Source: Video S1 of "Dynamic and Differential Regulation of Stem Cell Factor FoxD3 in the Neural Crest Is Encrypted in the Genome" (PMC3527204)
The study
The authors look for the DNA elements that control the transcription factor gene FoxD3 in the neural crest of chick embryos, a migratory cell population that arises in the dorsal neural tube, and test them by electroporating fluorescent reporter constructs.

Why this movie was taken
To follow three enhancers in the same living tissue. Embryos were electroporated at stage HH4 with three reporters together, incubated for roughly 16 h, and cultured as a transverse slice through the cranial midbrain region. Green: FoxD3 enhancer NC1 (Citrine). Blue: FoxD3 enhancer NC2 (Cerulean). Red: a previously identified cranial neural crest enhancer of Sox10 (Cherry). Colour marks cells with reporter protein, which may persist after an enhancer turns off; only electroporated cells can show it. Grey is the slice itself. Single panel, 70 frames. Frame interval, total duration and scale are not stated; the printed clock reads 1 s in the first frame and 0 s in the last, so it does not appear to give real time or a reliable order.

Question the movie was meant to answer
Where and when is each of the three reporters seen in the slice, and do they appear in the same or different cells?

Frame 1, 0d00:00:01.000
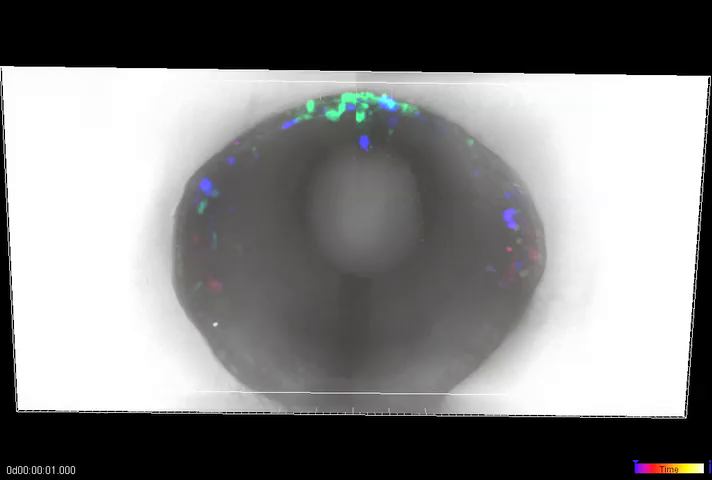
This is a transverse slice through the chick midbrain, in which the neural tube probably surrounds the pale central lumen and ectoderm covers the outside. From other work, cranial neural crest cells form in the dorsal neural tube, lose their epithelial attachments and migrate down both sides beneath the ectoderm. FoxD3 helps specify and maintain these cells, and Sox10 normally switches on around the time they leave. The three reporters ask whether separate enhancers divide this sequence between them; because electroporation is mosaic, a dark cell need not have an inactive enhancer.

The slice already holds crest at several stages. NC1 reporter is strongest in a cluster at the dorsal midline, where crest would be premigratory or just leaving, with weaker cells down the flanks. NC2 reporter marks some cells in and beside that cluster, one deeper toward the lumen, and bright cells well down both sides, so emigration has probably begun. Sox10 reporter is faint and mostly lateral, among the cells farthest from the midline. NC1 and NC2 signals coincide at one dorsal spot, which could be a co-expressing cell or two cells stacked in depth. Lateral NC1 signal could be continuing activity or Citrine inherited from the midline.

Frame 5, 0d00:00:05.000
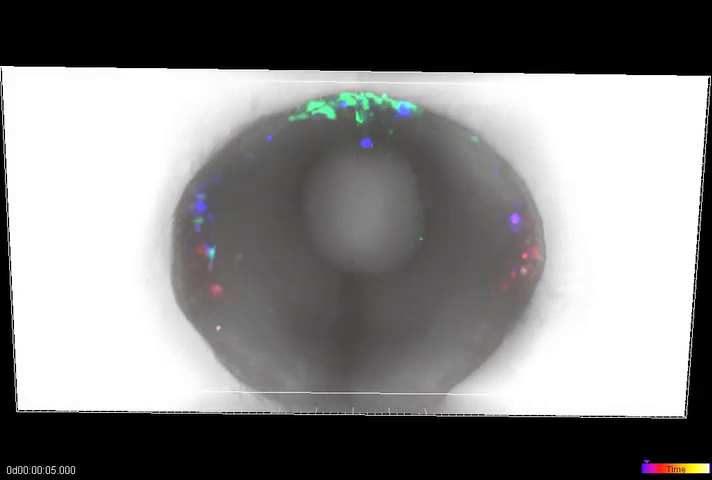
Crest cells keep leaving the dorsal midline, and some flank cells now carry more than one reporter. An NC2 reporter cell at the edge of the dorsal cluster moves away from it down one side, rounding up as it goes, and a bright NC2 cell farther along that flank also shifts ventrally, probably by crawling beneath the ectoderm. Most strong NC1 reporter stays at the midline, where cells stretch laterally. The dorsal NC1/NC2 overlap shrinks to a rim that shifts sideways together with the NC2 cell, so two stacked cells and one co-expressing cell both remain possible.

On the same flank, a spindle-shaped cell shows NC1 and NC2 signal together, although inherited Citrine could account for the NC1 part. On the opposite flank, a rounded NC2 cell acquires Sox10 reporter, suggesting that the Sox10 enhancer is switching on in NC2 cells. Sox10 reporter strengthens on both flanks, but on the opposite flank most of the rise comes in a single step, just as a bright speck turns Cherry-tinted, so display or gain probably contributes.

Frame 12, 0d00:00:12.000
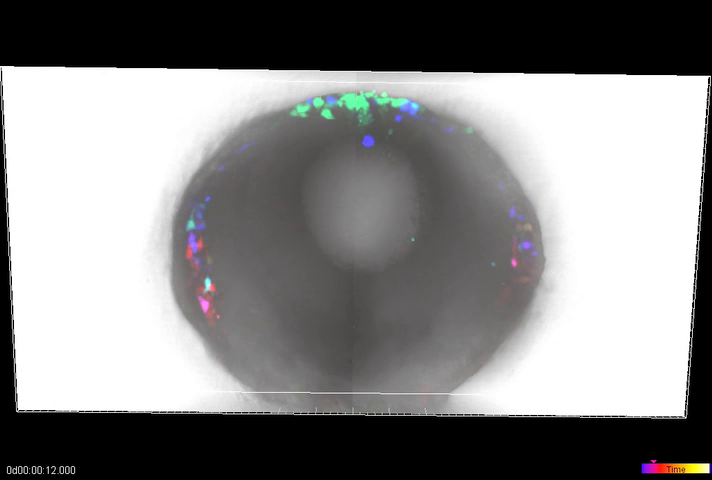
Crest cells keep streaming ventrally along both flanks, and Sox10 reporter comes up within a stream that already carries NC2 reporter. On one flank, new Sox10 cells brighten among the NC2 cells farther back, while the leading cell intensifies and shows NC2 and Sox10 signal together. Sox10 reporter weakens at the front on the opposite flank, so a uniform display gain cannot explain the rise; those cells may have left the imaged depth.

The spindle-shaped NC1/NC2 cell travels ventrally about twice as far as the leader, nearly catching it. Its two signals stay together throughout, favouring one co-expressing cell, although inherited Citrine remains possible.

At the dorsal midline, NC1 cells stay bright but many shorten and separate, probably as they loosen contacts. Faint, stretched NC2 cells now lie between this cluster and the flanks, suggesting further emigration. The deep NC2 cell near the lumen barely moves.

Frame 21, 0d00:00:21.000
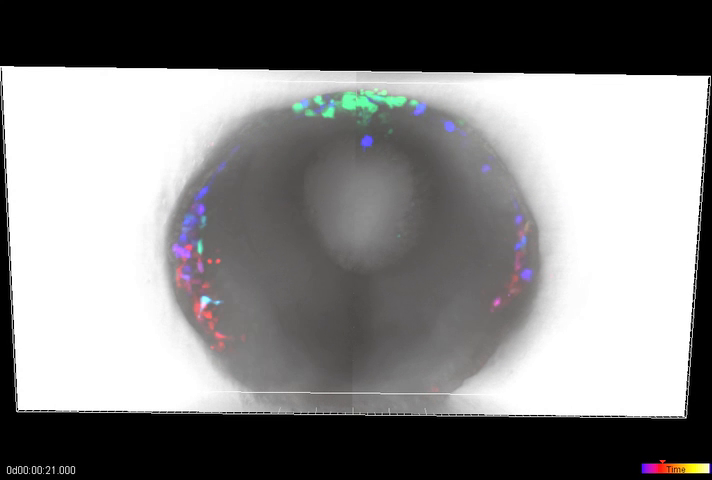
The crest streams now show a graded order: NC2 reporter dominates behind, NC2 and Sox10 signals coincide in several mid-stream cells, and Sox10 reporter dominates at the front. The graded order fits cells switching on the Sox10 enhancer as they migrate, with Cerulean probably fading later. The former NC2/Sox10 leader shrinks and can no longer be picked out among Sox10 cells at the advancing front, but leaving the imaged depth would look the same.

The NC1/NC2 spindle cell slows and branches, extending a process medially, perhaps while probing for a new direction. Farther back, another NC1/NC2 cell elongates and pushes ventrally through the stream.

On the opposite flank, NC2 cells spread from the dorsal cluster down the side, and the Sox10 front reappears and extends ventrally. Most strong NC1 reporter remains at the dorsal midline. The deep NC2 cell barely moves, so slice drift cannot explain the streaming.

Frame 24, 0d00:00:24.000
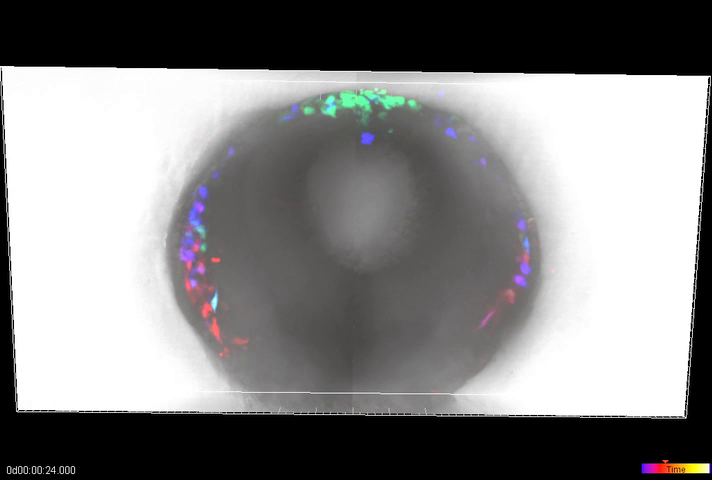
The crest cells at the stream fronts are now elongating along their path. On one flank, Sox10 cells stretch into a spindle-shaped file and the tip advances ventrally, with one cell reaching medially. On the opposite flank, the rounded leader, carrying Sox10 reporter with some NC2 signal, becomes a spindle and advances ventrally and medially ahead of a second Sox10 cell, probably by pulling on matrix along the route.

The branched NC1/NC2 cell did choose its medial process: its lateral body retracts into that side, then the cell realigns along the stream's medial edge, with little ventral progress. A whitish overlap with Sox10 reporter disappears as it shifts, favouring a stacked neighbour over triple expression.

Farther back, the NC1-rich cell shortens and dims in place. At the dorsal cluster's edge, a strong NC1 cell fades while an NC2 cell stretches outward; reporter loss or departure from the imaged depth could explain the fading. Most NC1 signal remains dorsal.

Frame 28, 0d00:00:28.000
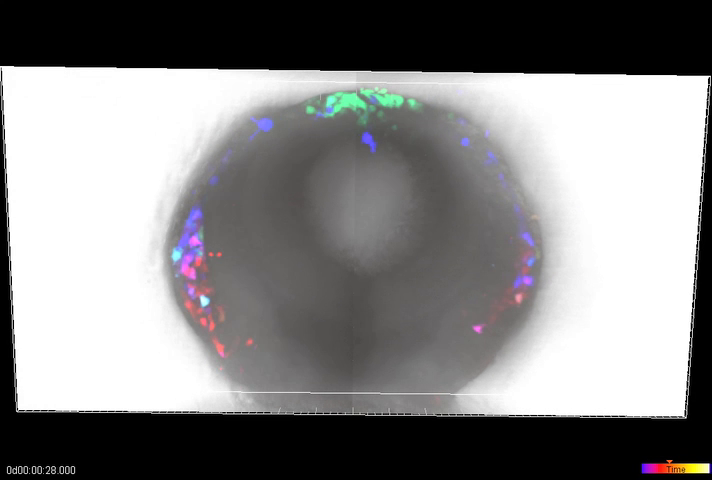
Crest cells are still joining the streams, and the Sox10 enhancer appears to be switching on partway along the route. On one flank, an NC2 cell leaves the edge of the dorsal cluster by stretching into a spindle, then gathers into a rounded body with two leading processes, probably testing the route ahead. Farther down, an NC2/Sox10 cell brightens in Sox10 reporter as it moves ventrally; more double-signal cells appear around it, supporting activation during migration.

The rear NC1/NC2 cell crosses laterally toward the ectoderm with both signals together, strengthening the case for one co-expressing cell. The NC1/NC2 cell ahead shortens and shifts laterally with little ventral progress, and Sox10 signal rises across its whole body while the rear cell shows none. It has probably switched on the Sox10 enhancer too, and so carries all three reporters, although Sox10 neighbours lie close. The Sox10 front almost stalls.

A pair of medial Sox10 spots, already apart earlier, touch and then part again; this argues against a new division and fits fragments of a dying cell. Opposite, the leader creeps ventromedially, then compacts. The deep NC2 cell extends toward the lumen, while strong NC1 signal stays dorsal.

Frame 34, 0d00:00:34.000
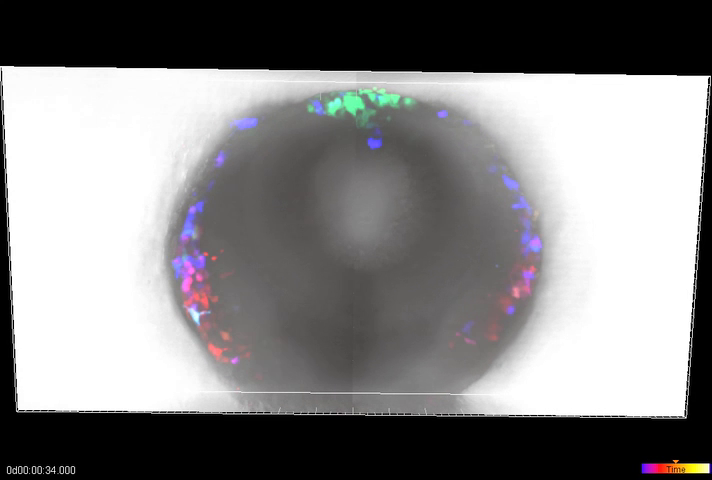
The crest cells now migrate by alternating compact and extended phases while new cells keep feeding the streams. On one flank, the NC2 cell that had left the dorsal cluster loses its two processes, passes through a lobed shape and straightens along the ectoderm, probably having settled on one direction. The front NC1/NC2 cell moves ventrally while compact, then extends processes both medially and laterally. Its Sox10 signal keeps to its outline as it travels past different neighbours, supporting a cell that carries all three reporters. Its rear counterpart fades quickly at the lateral edge after a brief extension; departure from the imaged depth is likelier than such fast Citrine loss.

On the opposite flank, NC2 cells advance ventrally and one carries Sox10 signal, again consistent with activation en route. The leader stretches ventromedially and dims. NC2 signal also appears near both fronts, so the graded order is not strict.

The medial Sox10 spots neither spread nor migrate, and a third speck joins them, favouring fragmentation over division. The deep NC2 cell retracts and rounds, and a faint second NC2 body appears between it and the dorsal cluster. Most NC1 signal remains dorsal, over about four-fifths of its starting area.

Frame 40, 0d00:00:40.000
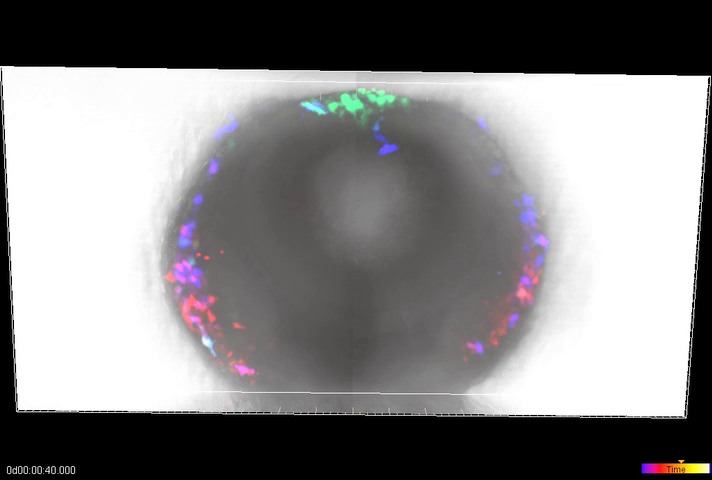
Crest cells keep leaving and migrating ventrally on both flanks, and the NC2 stream now contains more Sox10 reporter. On one flank, cells partway down that were mainly NC2-labelled become a compact group carrying both signals, again consistent with activation en route, though mixing with Sox10 neighbours could contribute. A Sox10 cell beside them protrudes toward the ectoderm, while another moves medially out of the stream.

The front NC1/NC2 cell drops its side processes, straightens and travels quickly ventrally, probably because one leading process has won. At the stream tip, an NC2/Sox10 cell advances farthest, so NC2 reporter clearly persists after Sox10 reporter appears.

At the dorsal cluster's edge, an NC1-bearing cell stretches laterally and gains overlapping NC2 signal, perhaps starting to leave with both reporters; a stacked NC2 neighbour remains possible. Opposite, a small NC2 cell moves steadily away from the midline.

The deep NC2 cell shifts toward the lumen, then spreads sideways: it is motile but not following the crest route. Two further bodies brighten between it and the dorsal cluster, the upper one NC1-tinted, so a short chain now spans the dorsal wall; these may be cells arriving from the cluster or cells there gaining reporter. The medial Sox10 specks stay put.

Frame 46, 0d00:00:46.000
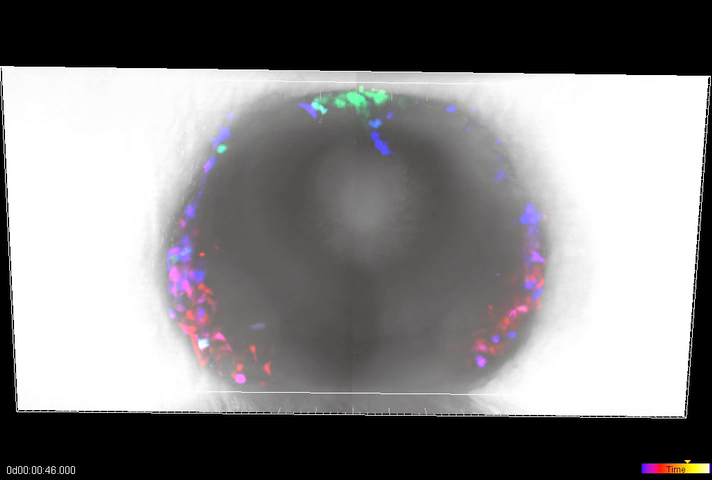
The crest streams are spreading out: cells behind string into a chain along the ectoderm, while Sox10 cells at the front disperse medially. On one flank, NC2 cells elongate until a thin process bridges a gap between them, probably the protrusion of one migrating cell. Behind the doubly labelled group, weak Sox10 signal appears in or beside NC2 cells, consistent with activation en route.

The front NC1/NC2 cell stalls and shortens. The NC2/Sox10 leader rounds up and stays rounded while a Sox10 cell moves past it medially; this may be a pause or preparation for mitosis, but no division is visible. Opposite, the leader moves ventrally, then rounds.

The dorsal NC1 cluster shrinks sharply, from about three-quarters to about half of its starting bright area. Only one compact flank cell brightens in NC1 reporter, almost in place, far too little to balance that loss; falling reporter or departure from the imaged depth therefore fits better than a mass exit of NC1-labelled cells.

At the dorsal cluster's edge, an NC2 cell separates outward from a shortened NC1/NC2 body, so the earlier overlap was at least partly two neighbours. The deep NC2 cell becomes two-lobed, then lines up with the bodies above it; it may have divided or been joined by a neighbour.

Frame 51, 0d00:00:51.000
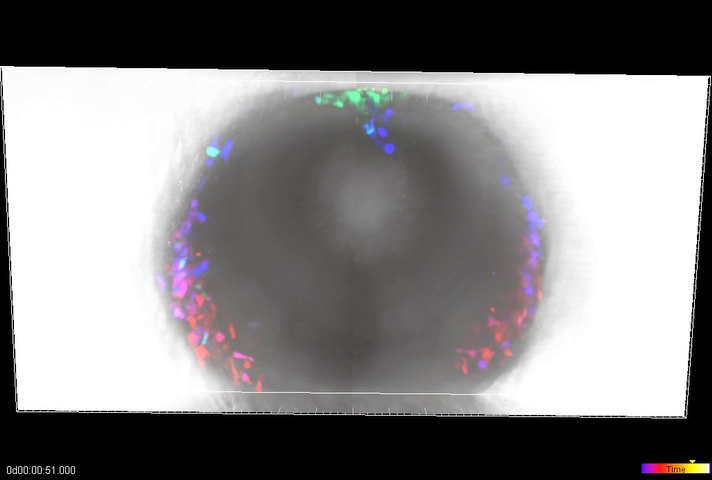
Crest cells at both fronts are fanning out medially. On one flank, Sox10 cells elongate and reach the edge of the imaged volume. The rounded NC2/Sox10 leader stretches soon after its pause; with no clear daughter pair, a pause is likelier than mitosis. Opposite, Sox10 cells pass the nearly stationary leader medially, while NC2 cells behind string out along the ectoderm.

The compact NC1 flank cell brightens and gains NC2 signal throughout its body, staying distinct as an NC2 neighbour slides around its medial side. This favours real co-expression, with both enhancers probably active away from the midline, although entry into the imaged depth could add brightness. Another NC1/NC2 cell stretches ventrally within the NC2/Sox10 group. The front one shrinks from view, then a thin NC1/NC2 profile appears nearby, perhaps the same cell changing depth.

The deep NC2 chain breaks into separate bodies, one rounded and nearest the lumen, with an NC1/NC2-tinted cell and further NC2 bodies above it; arrival, new activation or division could each contribute. The dorsal NC1 cluster keeps losing signal, to a little over two-fifths of its starting area.

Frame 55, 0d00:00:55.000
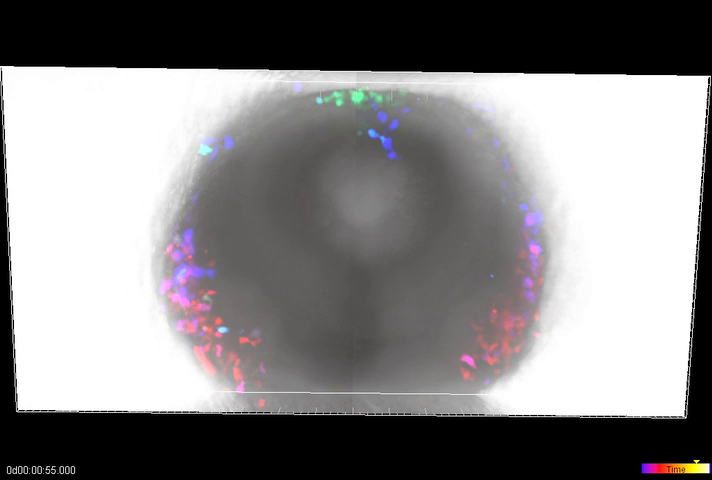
The crest streams keep advancing, and their NC2 tails are closing on the level of the flank where Sox10 reporter begins. On the first flank that level has hardly moved since early in the movie, although the fronts have travelled far ventrally, so NC2 cells probably gain Sox10 reporter at about the same point along the route. On that flank, a trailing NC2 cell rounds, stretches ventrally and joins the stream, where Sox10 signal now lies beside the rearmost NC2 cells. Opposite, NC2 cells midway down gain Sox10 signal, while an NC2/Sox10 cell brightens at the medial front, perhaps rising into the imaged depth.

The compact NC1/NC2 flank cell sends a brief process toward the ectoderm, then retracts it without advancing, as its NC2 neighbour moves medially away; it is motile but not yet joining the stream. The front NC1/NC2 cell almost vanishes, then reappears with branched medial processes before compacting, favouring a depth change over reporter loss.

In the deep group, the NC1/NC2-tinted cell extends a thin bridge to the NC2 cell near the lumen, probably a protrusive contact. Dorsal NC1 signal falls further, to about a third of its starting area.

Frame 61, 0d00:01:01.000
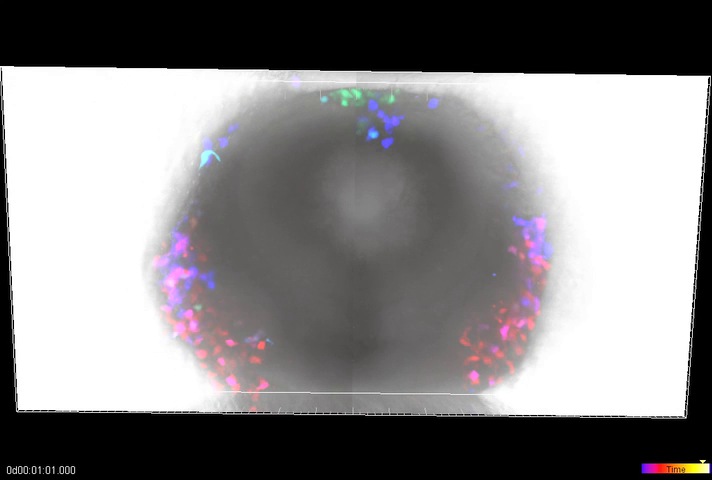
Crest cells are still entering the streams late in the movie, and the trailing ends are becoming crowded with NC2/Sox10 cells. Beside the dorsal cluster, an NC2 cell moves steadily outward from the midline. Farther along that flank, another trailing NC2 cell becomes wedge-shaped, reaches toward the stream and joins NC2/Sox10 cells, while Sox10 cells appear beside them, through activation or entry into the imaged depth.

At both fronts, cells include more rounded bodies with Sox10 and some NC2 signal, perhaps from followers catching up. This weakens the earlier idea that Cerulean simply fades toward the front.

The trailing NC1/NC2 flank cell now edges ventrally: it tries a medial process, withdraws it, sends a long ventral one, then shortens and forks, probably still probing for direction. A rounded NC2 cell beside it carries some Sox10 signal well behind the stream, so Sox10 onset is not strictly tied to one level. The front NC1/NC2 cell becomes a faint branched profile.

In the deep group, the bridge is lost and the two cells separate, favouring a transient contact. Dorsal NC1 signal is down to about a fifth of its starting area while NC2 cells around it stay bright, so a general loss of light cannot explain the fall.

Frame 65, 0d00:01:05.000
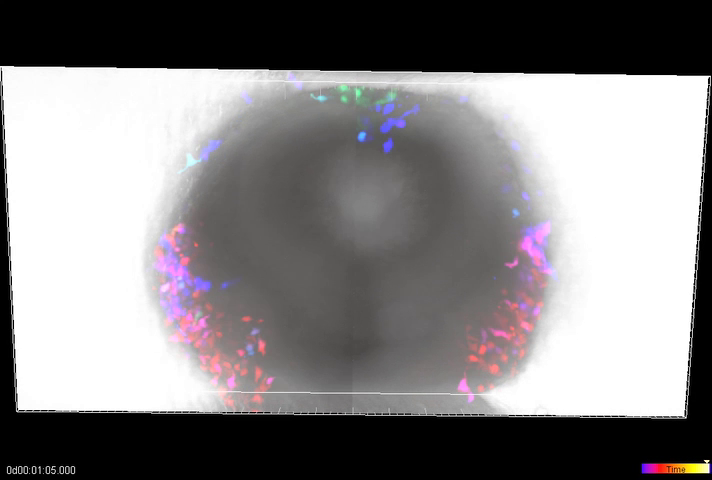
The rear of both crest streams is now rich in NC2/Sox10 cells, but the graded order survives: cells with NC2 signal alone still lie mostly behind, and cells with Sox10 signal alone still lie mostly toward the fronts. On one flank, Sox10-bearing cells brighten at the trailing edge; opposite, the trailing cells become strongly NC2/Sox10. Because Sox10 signal still begins at roughly the same level of the flank, late NC2 cells have largely come down to it, which fits activation en route, although entry into the imaged depth could contribute.

The trailing NC1/NC2 cell still probes more than it travels: it stretches ventrally, becomes multipolar, compacts, then extends a thin process toward the ectoderm. NC2 neighbours close in behind it. Midway down this stream, an NC2 cell bulges medially, detaches and dims as it moves inward. Opposite, an NC2/Sox10 cell elongates and takes the lead ventromedially.

In the deep group, the NC1/NC2-tinted cell becomes two-lobed, then rounds up at the lobe farther from its neighbours. This favours translocation through a protrusion over division, though a daughter could have left the imaged depth. Another deep NC2 cell stretches a long process dorsolaterally. Dorsal NC1 signal is below a fifth of its starting area.

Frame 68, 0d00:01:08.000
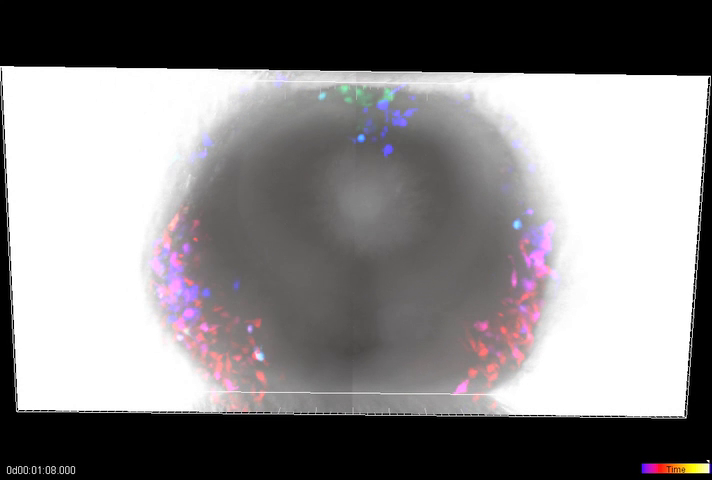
Late followers on both flanks are catching up with the crest streams. Opposite, a trailing NC1/NC2 cell brightens, stretches, briefly trails a dorsal process, then rounds up just behind the stream, with an NC2 neighbour arriving beside it. NC1 signal is thus seen in late followers on both sides, through continuing NC1 activity or inherited Citrine.

On the first flank, the probing NC1/NC2 cell fades to a trace within a few frames; leaving the imaged depth is likelier than such fast loss of two proteins. Its NC2 neighbours separate into two bodies. At the stream's rear, a Sox10 cell elongates dorsally along the ectoderm, perhaps with some NC1 signal, so not every extension points ventrally.

The front NC1/NC2 cell becomes compact and bright again and edges ventromedially; its whitish overlap with a Sox10 cell shrinks to one side of its body, favouring a stacked neighbour here. The detached NC2 cell shortens and slows medially.

In the deep group, NC2 cells shorten and separate, while the rounded NC1/NC2 cell barely moves. Dorsal NC1 signal is down to about a tenth of its starting area.

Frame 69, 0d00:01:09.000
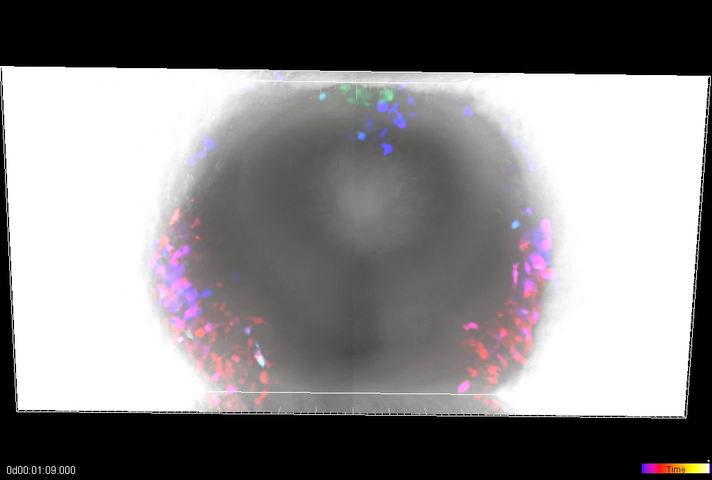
The crest cells mainly change shape over this short interval, and both streams keep their overall arrangement. On the first flank, the front NC1/NC2 cell stretches from a compact body into a spindle with both signals along its length, another turn of its extend-and-compact cycle and further support for one co-expressing cell. The detached NC2 cell dims further, probably by leaving the imaged depth.

On the opposite flank, the leader rounds up, while an NC2/Sox10 cell farther back shifts medially and arches, probably steering away from the ectoderm. Along the stream's medial edge, a spindle-shaped NC2/Sox10 cell shortens its dorsal tail as its body brightens, fitting rear retraction. The trailing NC1/NC2 cell stays rounded and has not joined the stream.

Beside the dorsal cluster, an NC2 cell brightens almost in place, more likely by entering the imaged depth than by sudden enhancer activation. In the deep group, the NC2 cell nearest the lumen extends side processes without migrating. Only a few weak NC1 bodies remain at the dorsal midline.

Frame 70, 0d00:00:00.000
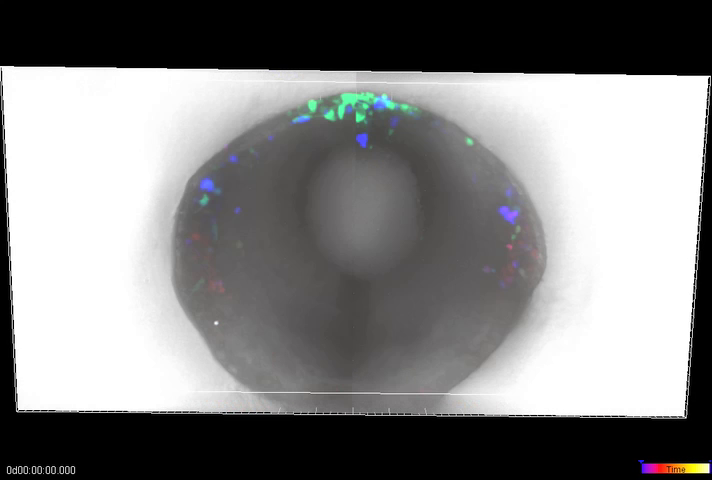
The crest has not run backward: the clock returns to zero and the slice resumes its early arrangement, so the movie has restarted, and this frame serves as a baseline for the net change. At the start, NC1 reporter fills a bright dorsal midline cluster, NC2 reporter marks scattered flank cells, and Sox10 reporter is faint and lateral. By the end, both flanks hold dense streams rich in Sox10 and NC2/Sox10 cells, with fronts far more ventral. The slice margin barely shifts, so migration must account for most of this. The lumen narrows by about a fifth, perhaps as the neural tube wall thickens.

The rise in double-labelled cells fits Sox10 enhancer activation in NC2 cells en route, with late NC2 and Cherry accumulation adding signal. The single deep NC2 body has become several, through division, new activation or arrival.

The dorsal NC1 cluster ends with about a tenth of its starting bright area. NC2 signal in the same dorsal band rises, and NC1-labelled cells do not build up on the flanks, so fading of the reporter after NC1 activity falls fits best; NC1 cells shifting out of the imaged volume, or leaving as their label fades, remain possible.

